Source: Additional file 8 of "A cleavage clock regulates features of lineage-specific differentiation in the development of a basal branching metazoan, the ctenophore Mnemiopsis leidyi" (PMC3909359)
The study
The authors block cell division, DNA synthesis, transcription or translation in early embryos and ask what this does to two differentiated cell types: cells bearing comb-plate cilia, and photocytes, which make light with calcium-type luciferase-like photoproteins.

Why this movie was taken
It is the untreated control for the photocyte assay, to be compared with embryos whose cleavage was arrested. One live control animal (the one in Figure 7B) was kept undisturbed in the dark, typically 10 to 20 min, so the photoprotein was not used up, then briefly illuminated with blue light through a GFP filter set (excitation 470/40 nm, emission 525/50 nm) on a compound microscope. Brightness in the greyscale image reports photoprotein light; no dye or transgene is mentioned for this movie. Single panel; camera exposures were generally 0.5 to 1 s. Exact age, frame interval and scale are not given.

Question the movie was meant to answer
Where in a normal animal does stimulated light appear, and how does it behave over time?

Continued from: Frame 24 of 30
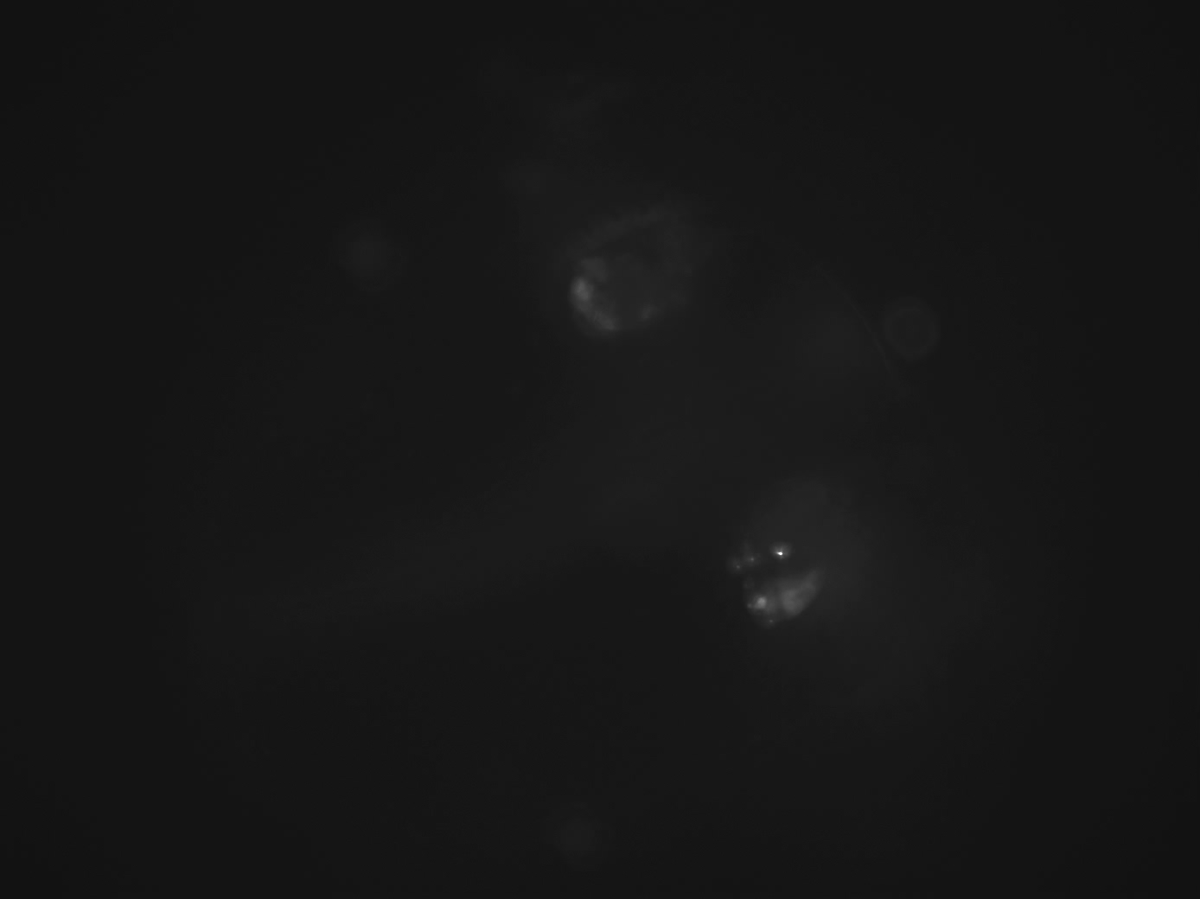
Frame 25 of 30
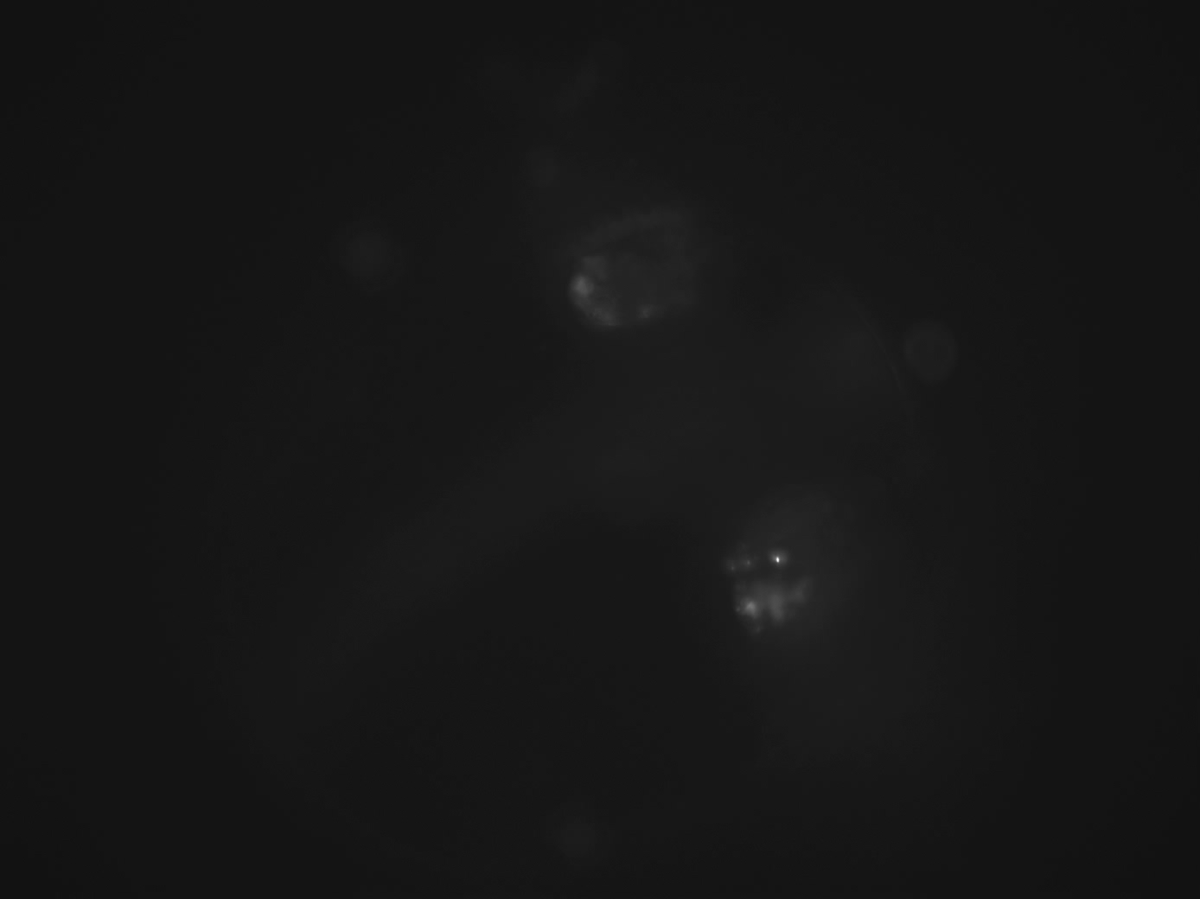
The animal deforms more strongly in this interval, and the movement now reaches the dense mass. Its broad part, previously one smooth wedge, is drawn in and splits into narrower, blurred lobes within one frame. The faint band across the body, probably the pharynx, also bends into a clearer arch, while the arc's patches shift only slightly. Muscle contraction in the soft mesoglea probably folds or tilts this tissue, although the frames show no trigger.

Photoprotein kinetics cannot explain the new outline, because depletion or bleaching would dim the tissue in place. The light of the whole mass hardly changes over this step; it is redistributed, so the local dimming is largely optical. Soft fluorescent contents squeezed in a canal could give similar lobes.

The rounded spot and the wedge slide together, whereas the late point and the small cluster of spots move less, so these probably sit on a neighbouring fold or layer. No new site lights up, so this deformation is not accompanied by visible fresh discharge.

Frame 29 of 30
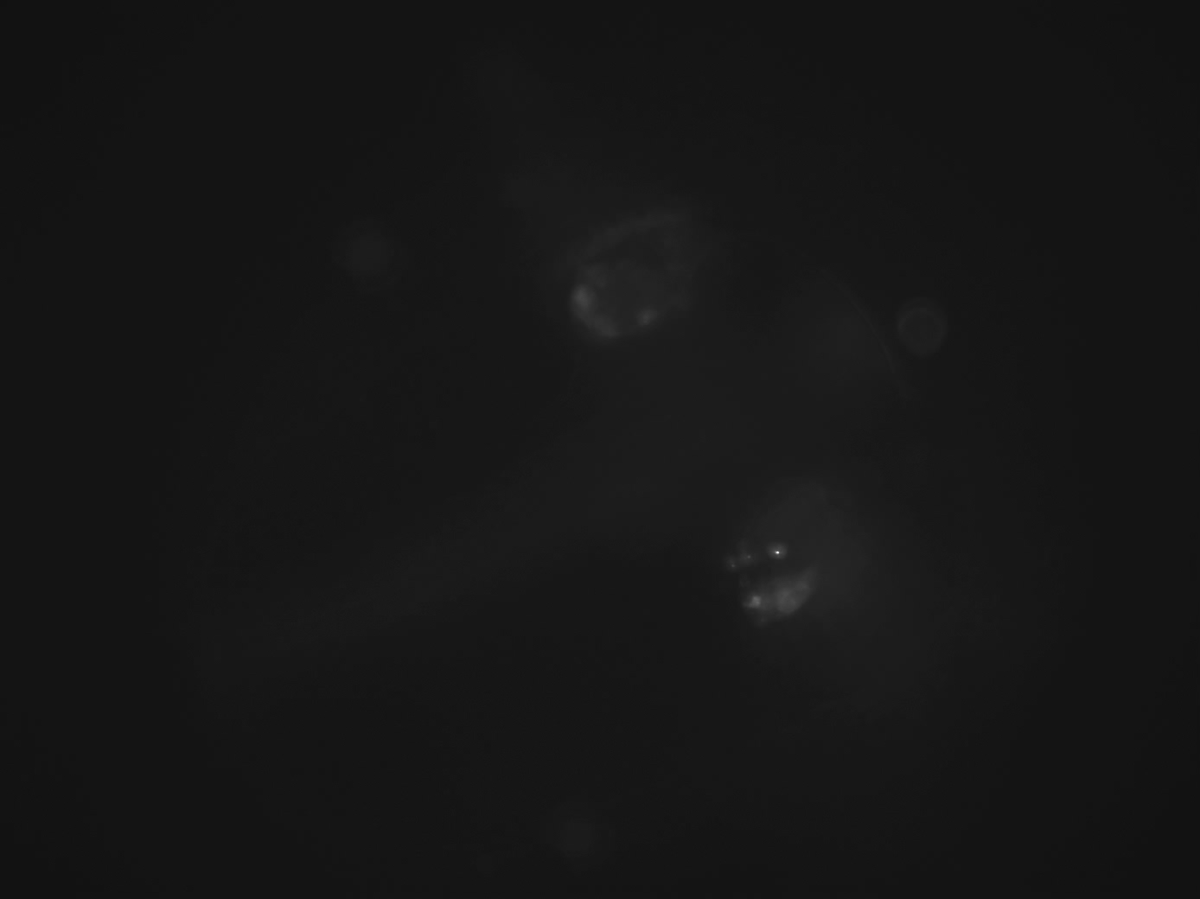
The animal relaxes from its strongest deformation, and the light-bearing tissue returns to nearly its earlier form while continuing to dim slowly. By frame 26 the dense mass has rejoined from lobes into one wedge, and the band across the body has flattened from an arch into a straighter slope. Both then largely hold. Muscle relaxation and elastic recoil of the mesoglea probably explain this. Such rapid recovery of the wedge fits attached tissue that briefly folded or tilted better than loose contents squeezed in a canal, but it does not show that the tissue is photocytes.

The arc settles slightly nearer the mass, and one lower patch sharpens as it moves, so refocusing is likelier than fresh discharge. No new site lights up.

The late point stays in place but now clearly fades: between frames 26 and 29, with the tissue almost still, it loses about a fifth of its total light, faster than the broad mass and about as fast as the rounded spot. By the test of a slow fade in place, a slowly draining photocyte has gained ground, although a lodged particle that bleaches would look the same. The mass's lasting glow means either slow photoprotein discharge or a steady fluorescent component.

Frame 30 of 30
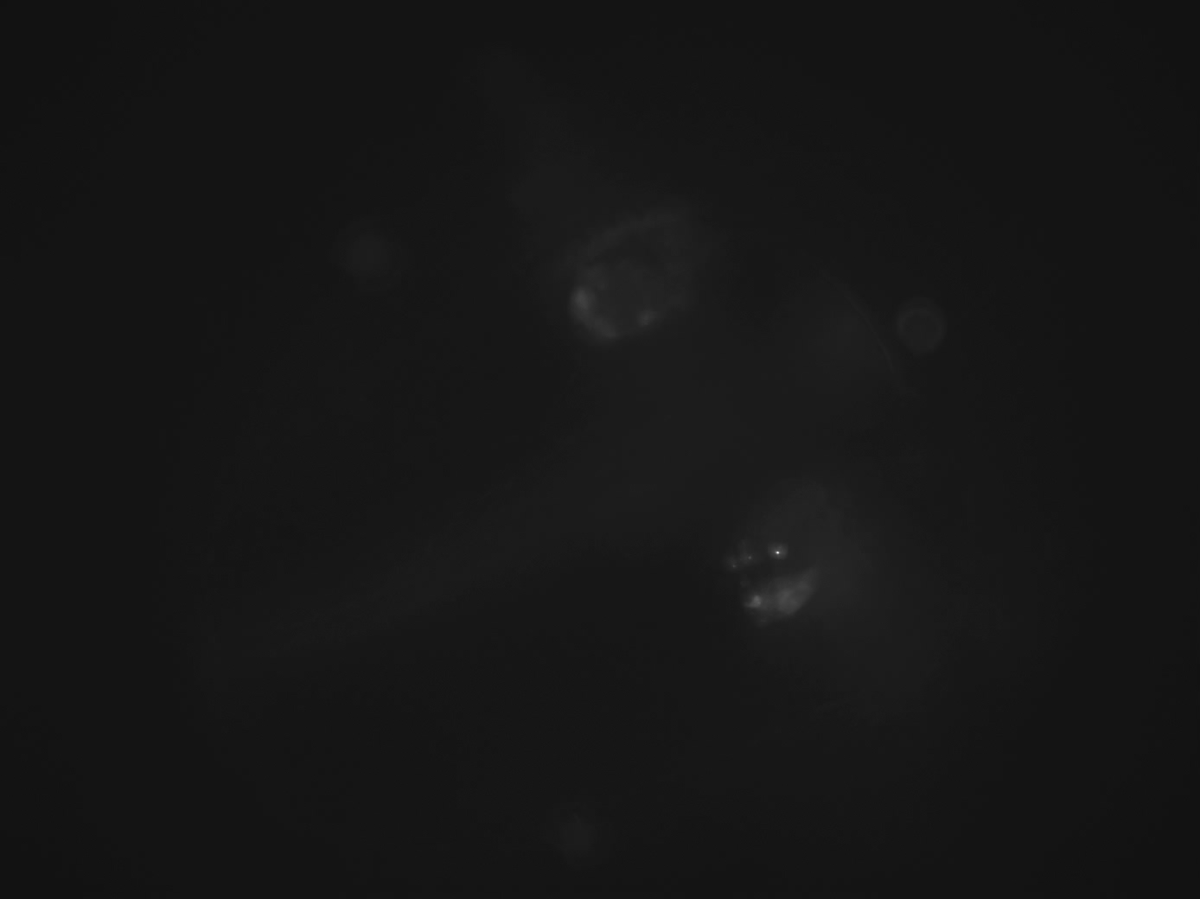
The animal changes little in this last step: both light-bearing regions stay in place, and no new site switches on. The arc's lower patch softens a little and the dense mass's lower edge changes shape slightly, which a small tissue tilt explains as well as further photoprotein loss does. The late point is still the brightest spot, but its centre has just dropped out of saturation and its total light is down by about two fifths from its greatest value. It has faded in place, as a slowly draining photocyte would, though a lodged particle that bleaches is not excluded.

Over the whole movie, this control confines its light to two regions flanking the probable pharynx, which fade gradually but incompletely. That fits photocytes whose active photoprotein is slowly spent or inactivated, with a steady fluorescent component probably contributing to what remains. Because the light of the two main groups was already on at the first frame, its rise was never seen, and their discharge cannot be separated from bleaching. Only the late points show both onset and decay. Recording stimulated light without blue excitation would settle this.

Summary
Photocytes in this animal probably hold a photoprotein already charged with coelenterazine and oxygen. In ctenophores generally, calcium entry makes each charged molecule emit once, recharging is slow, and light can inactivate the protein (PMC3570280). Signal was already on at frame 1, in two regions flanking the probable pharynx: an arc of patches, probably at a tentacle bulb, and a brighter dense mass with nearby spots. Both dimmed from frames 1 to 30, fastest early (about 10% in the first step, half gone by frame 10), leaving roughly a fifth to a quarter of the starting light in the main arc patch and broad mass. Blurred specks outside the lit tissue stayed constant, so the lamp did not fade. This fits a shrinking pool of active photoprotein, though bleaching would look similar. Point sources lit in or beside the mass at frames 6 (two), 8 and 13. The first three faded in place within a few to about fifteen frames; the last was greatest near frame 16 and lost about two fifths of its light by frame 30. The body deformed gently from frame 21, most strongly at frame 25, when the mass briefly split into lobes, then largely recovered by frame 26. Muscle is the probable cause. Frame intervals are unknown, so no rates in seconds can be given.

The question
The movie answers this partly. It shows where signal appears: two discrete regions, with the rest of the body nearly dark throughout (frames 1, 10, 18 and 30). Photocytes are known from the canals beneath comb rows (PMC3570280), but neither plates nor canals can be identified here. It also shows gradual, incomplete fading, clearest between frames 1 and 18, with no repeat flash of either whole group. Movement from frame 21 makes later brightness less reliable, and saturation hides the brightest cores early on. The onset in the main groups is not seen, and with blue excitation present photoprotein emission cannot be separated from fluorescence that bleaches. In the study's cleavage-arrested movie, bright points likewise fade from the first frame, to about half by its frame 3, while diffuse patches persist; unknown frame intervals prevent comparing rates.

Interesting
1. Points switched on late and singly or in pairs, in or beside the dense mass (frames 6, 8 and 13), then faded without travelling. Photocytes, or parts of them, may reach their calcium threshold independently. Confidence is moderate for frames 6 and 8 and low for frame 13, which faded slowly enough to be a lodged, bleaching particle. Imaging a calcium indicator together with emission, without blue excitation, would test this.

2. The arc's uppermost patch regained about a tenth of its light at frame 16 and looked ring-like, while its neighbours stayed still and kept fading. Cells there may have released light a second time. The gain is fairly certain; its cause is not, since a local focus change is possible. Recording several focal planes in darkness after stimulation would test it.

3. The strongest deformation (frame 25) came with no new light site, so contraction and light emission may be triggered separately. Confidence is low, because depleted photocytes could not respond visibly. Evoking contraction in fully dark-rested animals, while recording emission in darkness and movement under infrared light, would test this.

